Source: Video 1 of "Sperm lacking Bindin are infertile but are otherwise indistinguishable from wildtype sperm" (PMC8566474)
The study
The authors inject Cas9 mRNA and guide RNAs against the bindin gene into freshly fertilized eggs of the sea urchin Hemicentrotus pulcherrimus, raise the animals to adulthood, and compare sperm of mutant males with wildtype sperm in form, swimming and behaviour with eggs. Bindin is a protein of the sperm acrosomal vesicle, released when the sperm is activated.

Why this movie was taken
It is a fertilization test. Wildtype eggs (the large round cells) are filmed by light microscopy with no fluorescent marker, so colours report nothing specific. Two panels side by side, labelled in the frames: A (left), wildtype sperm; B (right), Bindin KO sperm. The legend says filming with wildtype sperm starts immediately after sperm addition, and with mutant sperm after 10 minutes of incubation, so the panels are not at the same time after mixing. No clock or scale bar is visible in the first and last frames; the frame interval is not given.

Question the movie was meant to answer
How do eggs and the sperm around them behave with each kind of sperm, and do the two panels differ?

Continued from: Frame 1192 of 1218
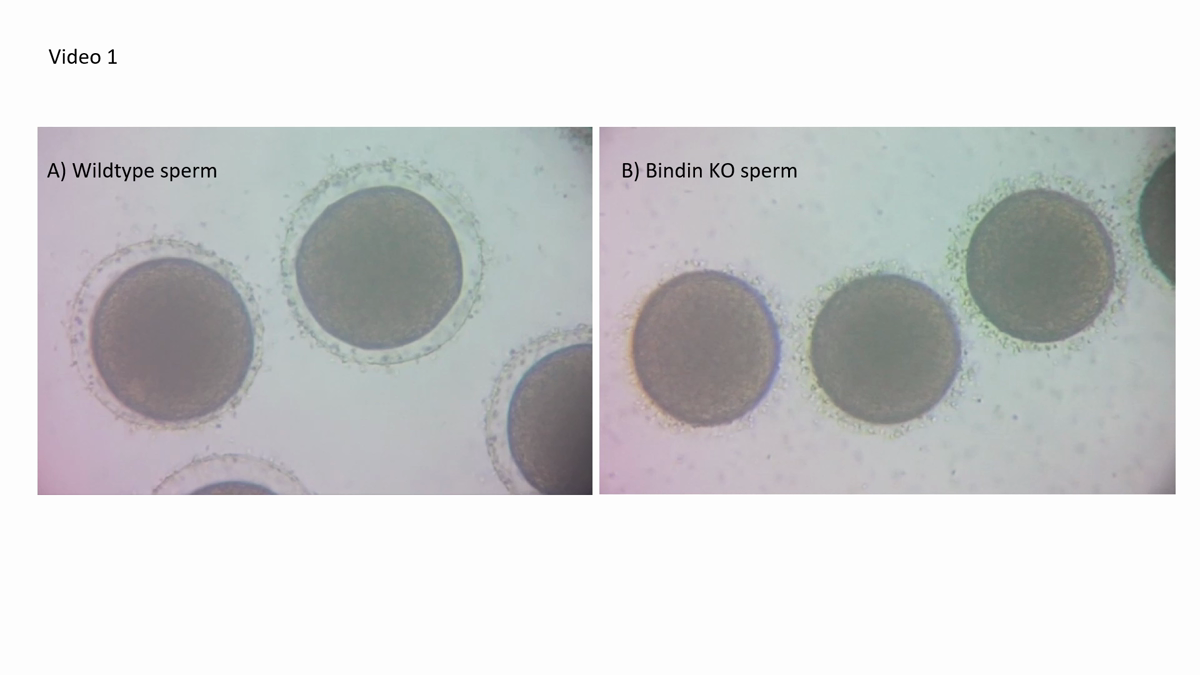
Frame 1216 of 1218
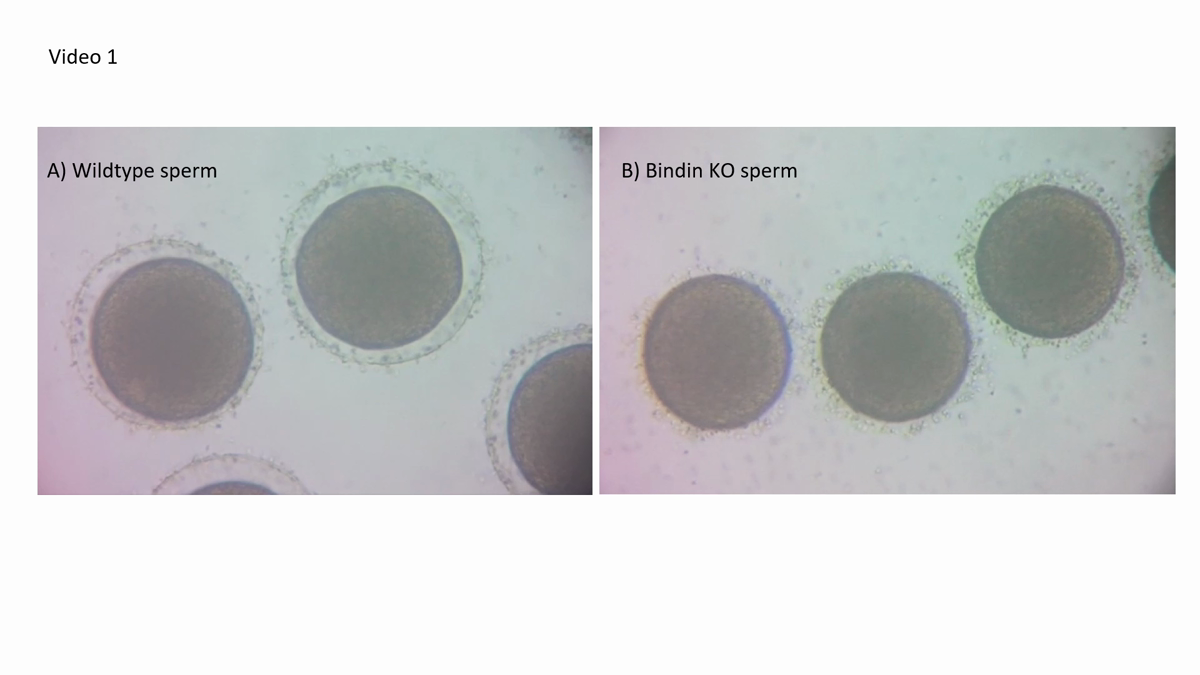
Eggs with Bindin-lacking sperm remain unactivated to the end of the clip: sperm still crowd their jelly, but every margin stays close-fitting and no envelope lifts. The eggs carry their fringes rightward together, slowly at first and then faster, with the leftmost also sinking slightly while the other full eggs rise slightly. This mostly shared drift with a small turn fits fluid flow better than each egg being pushed by its own sperm, although beating sperm could contribute. The fringes stay with the eggs, again consistent with sperm held in the jelly, without showing that they have bound the vitelline layer.

The wildtype panel is still held, so its raised envelopes add nothing new. Overall, wildtype sperm activated all four eggs that could be followed, whereas mutant sperm gathered without visibly activating any. That supports a need for Bindin after sperm reach the egg, probably in binding or fusion, but the movie does not resolve which, and the played mutant segment is short.

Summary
Sea urchin sperm must cross the egg's jelly, release Bindin in the acrosome reaction, bind the vitelline layer and fuse. From other work, fusion triggers a calcium wave that empties the cortical granules, and the vitelline layer lifts as the fertilization envelope. No clock is shown, so times are frame numbers.

With wildtype sperm, the lowest egg began lifting on one side by about 130 and had a wide envelope by 307. The upper egg raised a local blister from about 160 that shifted around its margin, then an envelope covering most of it by 460. The left egg raised two blisters that sank back (about 200 to 250, and 330 to 440) before a lasting envelope from about 475. The right egg lifted from about 360. Swelling slowed toward 910, the tight sides opening last. Sperm rode outward with the envelopes. This panel was then held.

With Bindin-lacking sperm, the panel was a held image until about 910, then played to the end. Eggs drifted with dense sperm fringes whose pattern kept changing, but no envelope lifted by 1216.

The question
The panels clearly differ. Wildtype sperm activated all four eggs that could be followed, raising sperm-studded envelopes (frames 154, 307, 460, 613). Bindin-lacking sperm surrounded their eggs densely, but every margin stayed close-fitting (frames 1, 1066, 1216), although filming began 10 minutes after mixing.

The movie answers the main comparison clearly for egg activation, but only partly for sperm behaviour and cause. It supports a need for Bindin after sperm reach the egg, but cannot itself separate acrosome reaction, binding, fusion or poorly responsive eggs. Other work in this species found that bindin-mutant sperm undergo the acrosome reaction but do not bind (PMC8403831), and the paper's swimming movie shows no obvious flagellar defect. Individual swimming cannot be traced here, few eggs are shown, and the played mutant segment is short.

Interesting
Bindin-lacking sperm accumulate around eggs, yet their fringe rearranges within a few frames, while sperm on wildtype envelopes largely keep their places (frames 613 to 910; 919 to 1066). Jelly could retain moving sperm without vitelline binding, or unactivated eggs may keep gathering them. The difference in movement is fairly certain; its cause is not, and playback speeds may differ. Compare jelly-free eggs, wash them gently, and label acrosome-reacted sperm.

Early lifts can sink back. The left egg's blisters (about 214 and 375) dented the egg beneath and then closed, and the upper egg's first blister moved about a fifth of the way round while rim sperm turned only 10 to 20 degrees. Released material could spread sideways under the layer, granule release could be partial at first, or a raised patch could turn out of view. I am confident of the events, less so of the mechanism. Image calcium and granule release live, with marked vitelline layers.

Sperm remain with raised envelopes to the end of played wildtype footage (about 910). In other work, a cortical granule protease detaches sperm and destroys their receptors (PMC9563080), so these may be bound incompletely, trapped in jelly or simply not yet released. Confidence is moderate. Film longer at higher magnification, with and without jelly and protease inhibitors.

